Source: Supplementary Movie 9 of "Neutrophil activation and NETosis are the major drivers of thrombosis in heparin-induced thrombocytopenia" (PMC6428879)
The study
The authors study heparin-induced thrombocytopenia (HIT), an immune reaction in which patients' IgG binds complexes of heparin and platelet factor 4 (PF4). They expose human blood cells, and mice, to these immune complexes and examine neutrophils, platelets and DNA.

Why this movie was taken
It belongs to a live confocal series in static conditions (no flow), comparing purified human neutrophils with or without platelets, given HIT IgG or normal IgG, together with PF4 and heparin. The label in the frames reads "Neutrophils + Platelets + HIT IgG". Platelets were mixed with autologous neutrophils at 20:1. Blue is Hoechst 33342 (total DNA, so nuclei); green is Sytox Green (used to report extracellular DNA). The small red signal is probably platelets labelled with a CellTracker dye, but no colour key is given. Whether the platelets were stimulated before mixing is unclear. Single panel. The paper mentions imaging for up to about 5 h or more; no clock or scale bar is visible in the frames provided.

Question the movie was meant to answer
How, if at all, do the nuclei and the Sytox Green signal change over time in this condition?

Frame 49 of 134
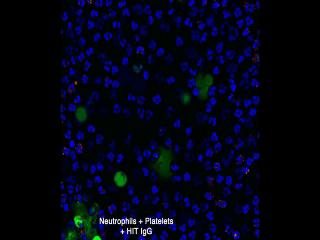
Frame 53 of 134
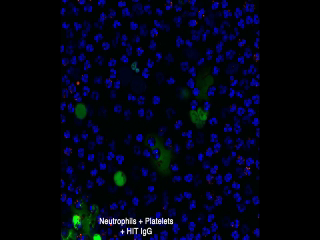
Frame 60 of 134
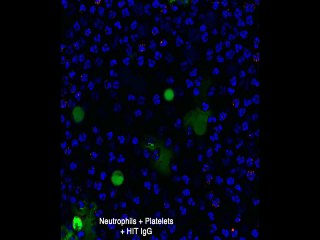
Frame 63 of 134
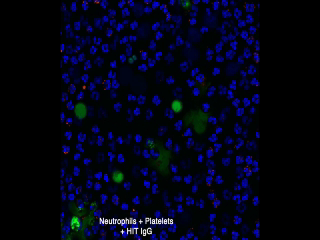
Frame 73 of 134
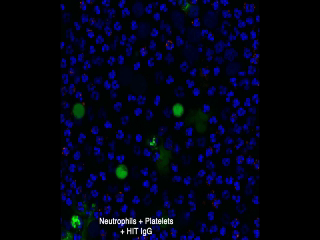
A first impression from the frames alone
Platelet-like puncta build up and stay on the footprint of a neutrophil that lysed much earlier, after its Sytox cloud has faded. Seen: the disc that becomes a Sytox cloud by frame 49 has almost faded by frames 60-63. Fine red puncta appear on that footprint from about frame 63, become denser and more streak-like around frames 87-115, and are still there at frame 132 as neighbours rearrange. Similar fields appear over later upper-right clouds. This gives one traceable site behind the population shift in the notes. The delay and continued build-up suggest recruitment to residual DNA or cell remnants rather than only puncta left by the lysed cell. Established: platelets and PF4 bind NET DNA. Inference: DNA too thin or too coated for Sytox to show, perhaps PF4-coated, may still hold platelets or platelet fragments. If so, Sytox area underestimates the lasting prothrombotic surface.

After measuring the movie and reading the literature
Platelet dye lodges on some burst-neutrophil footprints
In one movie of neutrophils and platelets given antibodies from patients with a heparin reaction, dim and nearly immobile platelet dye appeared on a minority of the spots where neutrophils burst (23 of 59 clearly), but usually while the released-DNA signal was still visible, and part of the build-up at the reported spot came from a neighbour bursting later.

When neutrophils in this dish die, the nucleus swells, fills with Sytox and bursts into a green cloud that fades. Do platelets then collect on what is left? The tests of cause (DNase, PF4 stain, late-added platelets, z-stack) cannot be run on the movie, so the substrate and mechanism stay open.

The red dye marks platelets: Supplementary Figure 6 states CM Orange-stained activated platelets. At the reported site the cell burst by frame 49-52. Its footprint held essentially no red before rupture and none for four images, while Sytox fell from 45 to about 10. Red appeared by frame 69 and stayed. So far the first reader is right. The later densening is mostly a different event: an arm appears at frame 90, and a neighbour bursts at frame 93 and gains red on its own area.

Across the movie the result is mixed. Of 59 lysis events, 32 end with more red than before, 23 clearly, and 22 end with none; 17 of 57 exceed their own displaced controls. In 30 independent events 15 gained red (0.19% to 1.93%, p=0.005). The order 'DNA fades, then platelets arrive' is not general: when sustained red began, Sytox was still at a median 42% of peak, and at or below 30% in only 7 of 26. In 7 of 26 red came within one image of lysis, as expected if platelets were already on the dying cell. Red also favours late ruptures (15/30 against 3/16 early) and the upper right (11/19 against 12/40).

What is firm is the location and fixity. Bare ground stays empty, and red on footprints recurs in place (84% after one image). Bright Sytox cores are not red, so bleed-through fails. New red is commoner beside live nuclei, so crawling neutrophils may carry some in, but half of it is away from them. Bright puncta disappear as dim specks spread, so fragmentation may contribute.

The normal IgG movie shows 1 clear event of 18, but it has little platelet signal and only two late ruptures, so dependence on HIT IgG is untested.

The source paper pictures the patches at 5 h without describing them in the passages read. NETs as a platelet scaffold, static adhesion included, are known. PF4 lowered NET procoagulant activity in one study, so 'a lasting prothrombotic surface' is not a safe inference. What remains new is a small one: counts and timing on single footprints in one HIT movie.

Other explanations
1. Residue: platelets already on the dying cell, out of the confocal plane, collapse into view (about 0.35). For: 7/26 sustained-red events start within one image of lysis; single plane. Against: pre-lysis red is 0.24%; 8/26 start six or more images later; the first site is empty for four images.
2. Delivery or smearing by crawling neutrophils (about 0.4 as a contributor, compatible with the main reading). For: red falls elsewhere and new red lies nearer nuclei. Against: half of new red is away from nuclei; growing footprint area reclassifies ground.
3. Platelet fragmentation (about 0.3 as a contributor): bright px fall from about 10-25 to 0-3 while red px rise from about 200 to 580. Bleaching could also lower bright px.
4. Lateness or location rather than lysis (about 0.15 as the whole cause): clear red in 15/30 late but 3/16 early ruptures, and 11/19 upper-right against 12/40 elsewhere. Against: bare ground stays empty.
5. Sytox bleed-through or autofluorescence (below 0.05): bright Sytox cores lack red and hue matches early puncta (G/R about 0.5). No unlabelled-platelet control exists here.
6. Display change (below 0.05): transient.

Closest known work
Nearest opened: PMC5975482 (passages). It states that NETs are a scaffold for platelet adhesion and aggregation, cites DNase-sensitive platelet adhesion to NETs under static conditions, and shows that isolated NETs aggregate washed platelets even after DNase or heparin. Same: platelets on NET material. Differs: isolated PMA-induced NETs, no HIT complexes, and no single-site time-lapse in the passages read. Left as new: only the per-footprint counts and timing in one HIT movie.
PMC6428879 (source, opened): pictures the end-point and shows DNA-dependent platelet deposition under flow; no per-site timing.
PMC10721321 (passages): PF4 compacts NETs and KKO raises nuclease resistance, but PF4 lowered NET/DNA procoagulant activity, which counts against assuming a prothrombotic PF4-coated residue.
PMC6892814 (passages): heparin-DNA-histone SYTOX-positive polymers associate with platelet aggregates; PF4 not found in them.
PMC11898727 (abstract only): review of platelet entrapment in NETs through DNA.
Gollomp 2018 JCI Insight (NETs in HIT): not opened; known only as cited in PMC10721321. The id I tried from memory was not in the collection.

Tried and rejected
My first draft said red comes mostly after the DNA signal has faded, on about half of the spots; the per-event test rejected the timing and cut the clear cases to 23/59. Steady build-up on one footprint was rejected: it plateaus, and a neighbour lyses. The 59-event p value (2e-5) is replaced by that from 30 independent events (p=0.005). The whole-frame red count included the white label and was discarded. Bleed-through, bare-glass settling and the brightness jump were rejected. A red budget cannot prove transfer or residue. The green granular mesh in Movie 8, without added platelets, looks similar; not quantified, so structured residue may form without platelets.

